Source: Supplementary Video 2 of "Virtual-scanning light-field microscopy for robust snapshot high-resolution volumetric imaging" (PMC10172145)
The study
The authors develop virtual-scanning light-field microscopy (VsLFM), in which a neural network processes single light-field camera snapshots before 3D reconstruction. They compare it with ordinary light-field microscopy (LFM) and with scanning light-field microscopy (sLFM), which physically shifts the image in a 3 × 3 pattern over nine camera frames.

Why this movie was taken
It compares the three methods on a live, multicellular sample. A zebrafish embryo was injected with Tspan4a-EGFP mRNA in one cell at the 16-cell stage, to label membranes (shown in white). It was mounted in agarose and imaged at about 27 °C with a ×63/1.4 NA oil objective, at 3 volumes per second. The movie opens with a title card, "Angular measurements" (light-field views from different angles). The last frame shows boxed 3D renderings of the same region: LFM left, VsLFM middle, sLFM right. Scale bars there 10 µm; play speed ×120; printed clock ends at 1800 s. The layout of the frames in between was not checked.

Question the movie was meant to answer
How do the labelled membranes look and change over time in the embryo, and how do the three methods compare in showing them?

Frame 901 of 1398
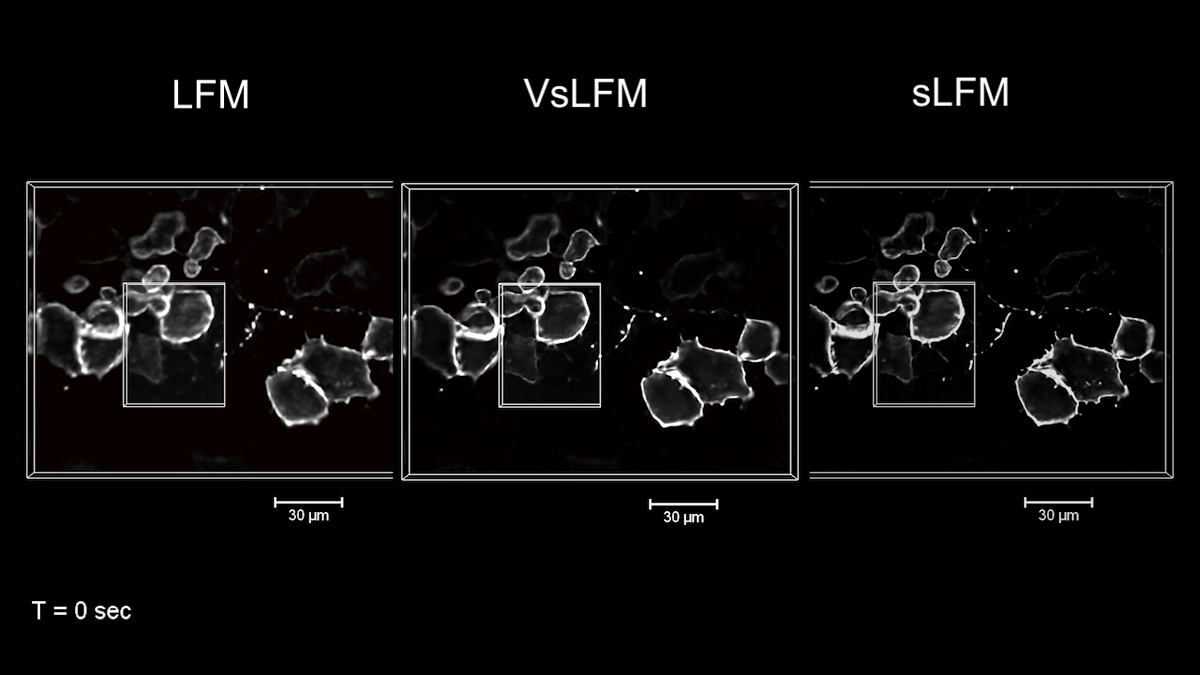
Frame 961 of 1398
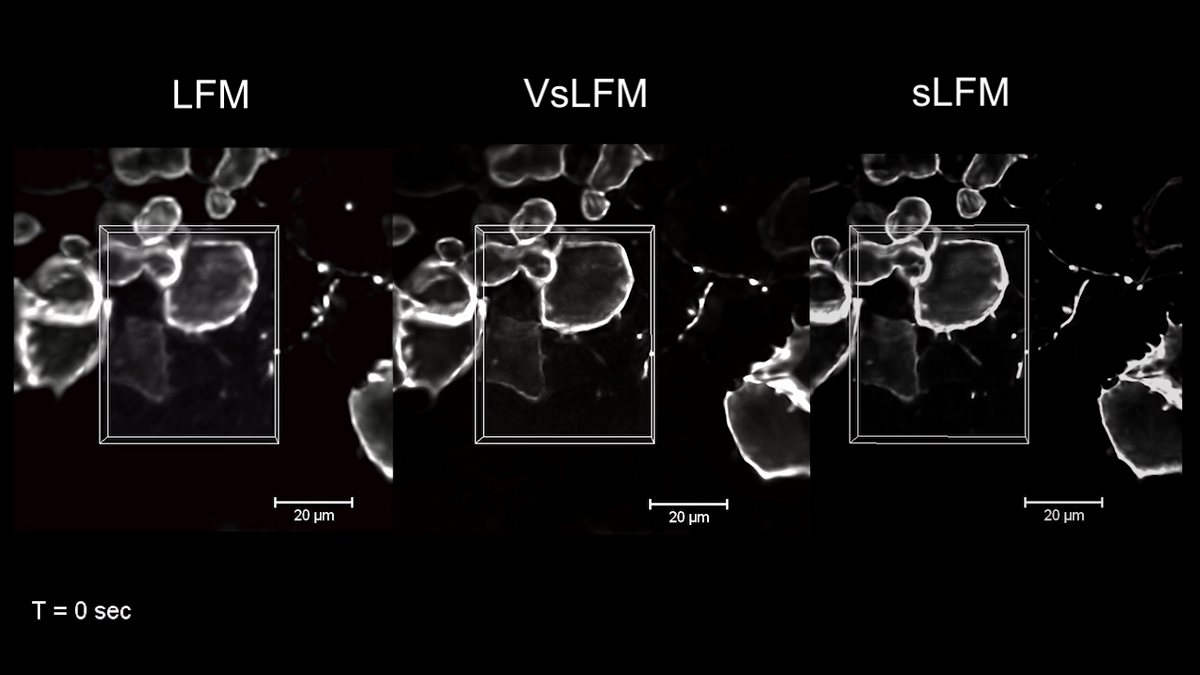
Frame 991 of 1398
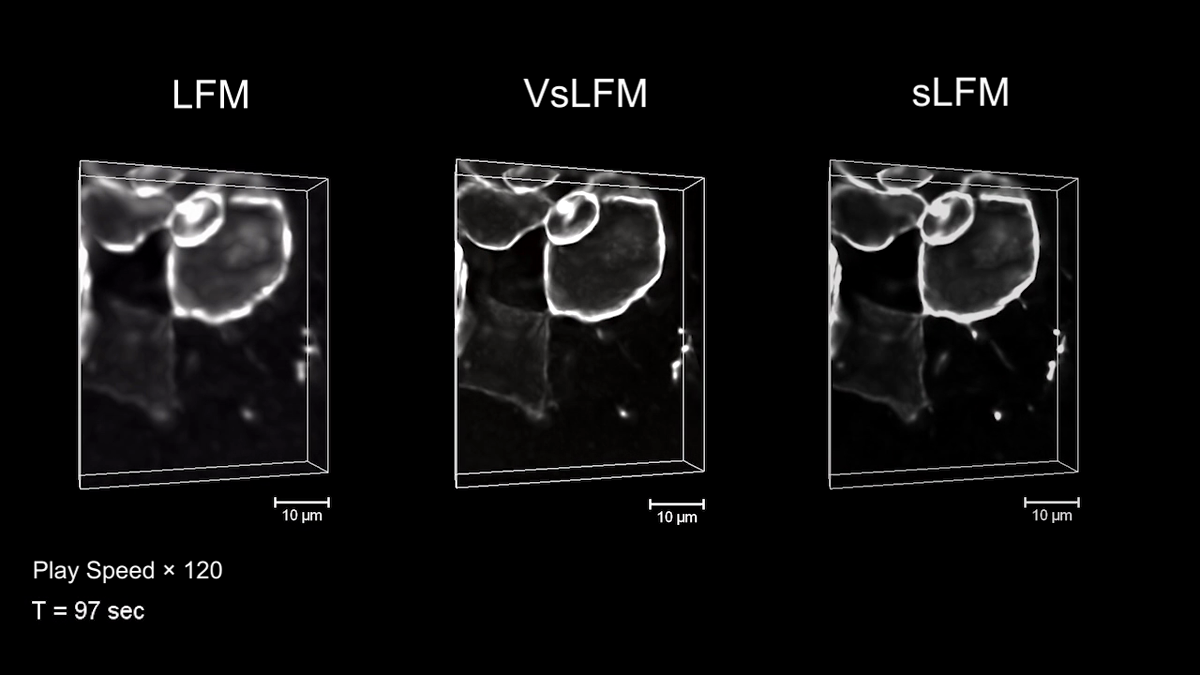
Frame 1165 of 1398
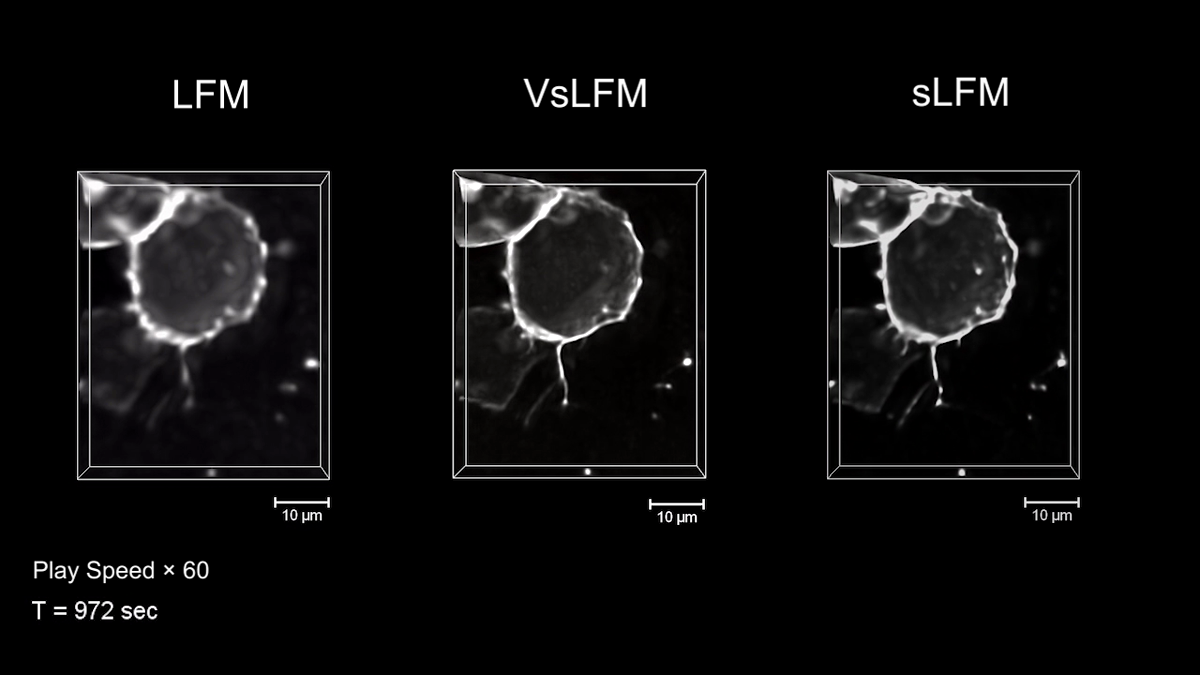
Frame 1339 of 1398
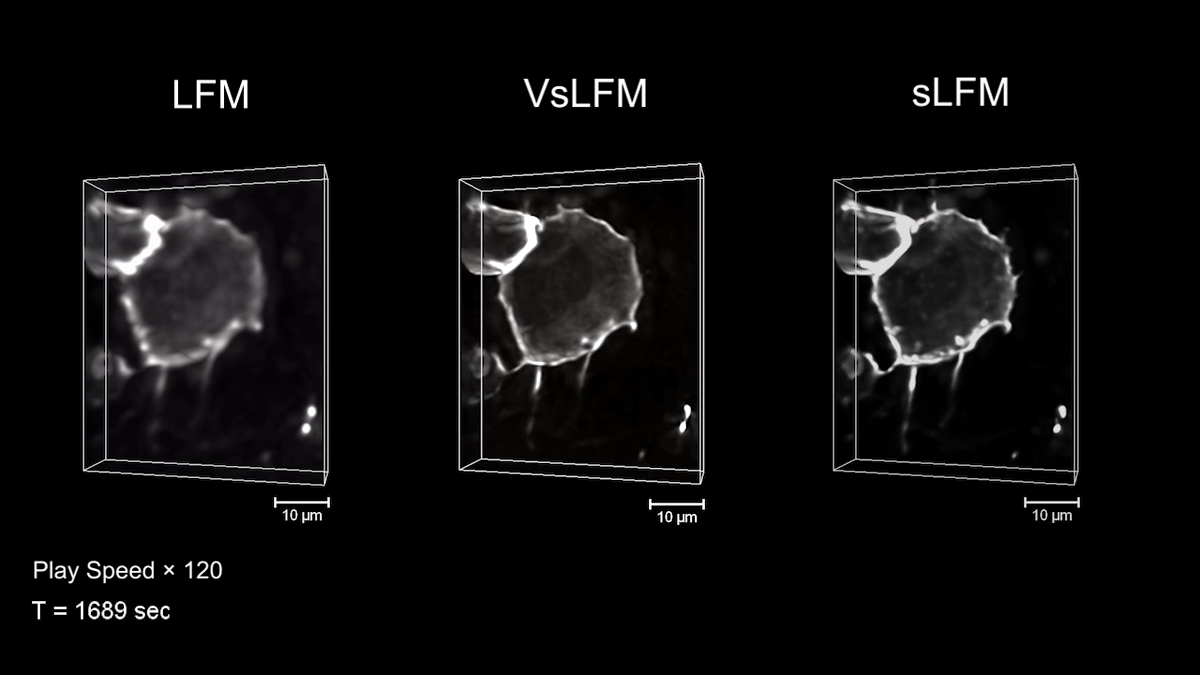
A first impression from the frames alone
A lone Tspan4a-positive bead travels steadily away from the central cell, with no visible thread, along the direction in which the strands later lengthen. Seen: one small bright bead lies well below the central cell at 43 s. It appears progressively nearer the far edge of the box at 278, 512, 746, 890 and 972 s, and is almost out by 1008 s. It is visible in all three methods. Read roughly from the contact sheets against the box and the 10 µm bar, it covers about 10 µm in about 960 s (around 0.6-0.7 µm/min), while the central cell stays nearly in place. The notes do not discuss this bead. Inference: a near-constant, one-way drift without a visible thread suits passive carriage by unlabelled cells, fluid or matrix moving past the labelled cell, or an adherent vesicle carried by an unlabelled cell. Brownian motion is a poorer fit. If it is a released migrasome-like vesicle, the movie records its transport.

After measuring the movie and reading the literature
One membrane speck drifts through fish embryo
In one live zebrafish embryo a single labelled membrane bead really does move about 13 µm in 16 minutes, mostly one way; some neighbours shift too, so ordinary tissue movement may be carrying it, but the carrier was not seen.

What could not be tested comes first. The claim that something carries this bead needs a marker for the unlabelled cells or fluid, and 3D registration of the raw volumes. Neither exists in the movie. The cause is therefore inference, from 1 bead in 1 embryo.

What is seen is firm. Only one cell's descendants are labelled, so a bright bead seems to cross empty space. In the 3D section all three reconstructions give the same track, 13 µm net in 965 s, about 0.81 µm/min. Because the box rotates, I looked in the movie's unrotated angular views and found the bead just below the inner box, drifting until about 1770 s with a mean-squared-displacement exponent near 1.8. The drift is directed and not a rendering effect.

Parts of the description need changing. Over the whole interval the central cell's edges move about 6.6 µm, leaving roughly 7.4 µm of relative motion. The course turns left after about 1300 s while the strands go nearly straight down. A fainter bead lies about 3 µm away at time zero and seems by eye to diverge, but its identity was not held.

Does the tissue carry it? The evidence is mixed. Over about 400-1790 s, 4 of 5 hand-chosen landmarks also move downward and 3 of 5 leftward; a polygonal cell stays nearly fixed, which rules out rigid in-plane drift. The lone bead travels about 1.5 times as far as bead B. In the cleanest window, 600-972 s without rotation, both measured neighbours share its leftward motion, but neither shares its downward motion: +3.73 pixels per minute for the bead against +0.50 and -0.42. Simple co-movement with the nearest labelled objects therefore fails in that direction. Local passive carriage remains my first choice at about 55%, lowered for this reason. Interstitial fluid, embryo tilt and an unseen thread all remain open; high gain shows no thread.

The paper passages I read mention only 'fiber movements' for this embryo. Figs 1 and 3 do not show it, and Supplementary Fig. 13, which does, was not supplied. The nearest paper opened, PMC10698254, already states that detached zebrafish migrasomes are redistributed, possibly by embryonic fluid. What is left as new is one short track of one bead of unknown origin and identity. No other movie of the paper tests it; two were opened.

The angular views' scale bars disagree about fourfold with the reconstruction bars, so distances should come from the reconstruction.

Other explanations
Each needs a test the movie cannot give (unlabelled-cell or fluid marker; raw volumes at 3 per second).
1. Slow interstitial-fluid transport of a free vesicle, about 17%. FOR: no thread; direction changes; motion differs from close neighbours in the flat window. AGAINST: MSD exponent about 1.8; little diffusive wandering at the sampling shown (fast sampling untested).
2. Whole-embryo drift or tilt moving layers differently, about 12%. FOR: 4 of 5 landmarks share downward motion. AGAINST: polygonal cell static within 3 px, which excludes rigid in-plane shift but not tilt.
3. Bead at the tip of an invisible thin protrusion, or pushed by the strands, about 10%. FOR: strands lie above it. AGAINST: no thread at high gain; it turns left while strands go down.
4. Brownian motion, about 3%. AGAINST: MSD exponent about 1.8.
5. Reconstruction artefact or different beads sampled, about 1%. AGAINST: three matching reconstructions and sLFM/VsLFM angular views.
Other, about 2%.

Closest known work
Nearest opened: PMC10698254 (by passages), a review of Jiang 2019: migrasomes in zebrafish gastrulae, once detached, are redistributed to embryonic cavities, 'potentially redistributed by embryonic fluid dynamics'. Same: Tspan4a-positive vesicles displaced from their source in zebrafish embryos. Differs: the passages read give accumulation, not a single-bead track or speed. Left as new: one track of one bead (13 µm, about 0.8 µm/min), with no proof that it is a migrasome.
PMC12408842 (by passages): review; some migrasomes stay local, others are displaced; one image of a tspan4a-GFP injected embryo; no track in what was read.
PMC12240845 (by passages): light-field paper with migrasome formation in a zebrafish embryo; free-moving EV trajectories tracked in Dictyostelium, not the zebrafish embryo in those passages.
Jiang et al. 2019 itself was not opened.

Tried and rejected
- Rotation artefact: rejected by the flat window and unrotated angular views.
- Single-method artefact: rejected, three reconstructions agree.
- Angular LFM tracking: failed, 0 of 111 frames above threshold, so LFM supports only the reconstruction.
- Rigid in-plane drift: rejected, one cell of five landmarks is nearly static. Tilt not tested.
- Common shake: with the hand-guided track, detrended positions of the lone and small bead are not correlated (x -0.18, y 0.01). A check's 0.24/0.35 came from a track that had jumped and was discarded.
- First landmark tracks of polygon cell, bead C and far-left sphere jumped targets and were discarded; template matching replaced only some. Landmarks were chosen by eye, so 4 of 5 is not an unbiased sample.
- Second-bead divergence: tentative, by eye.
- Central-cell centroid: not used, window cut the cell.
Not run: local flow of unlabelled cells, 3D registration, full-rate MSD; the data are absent.

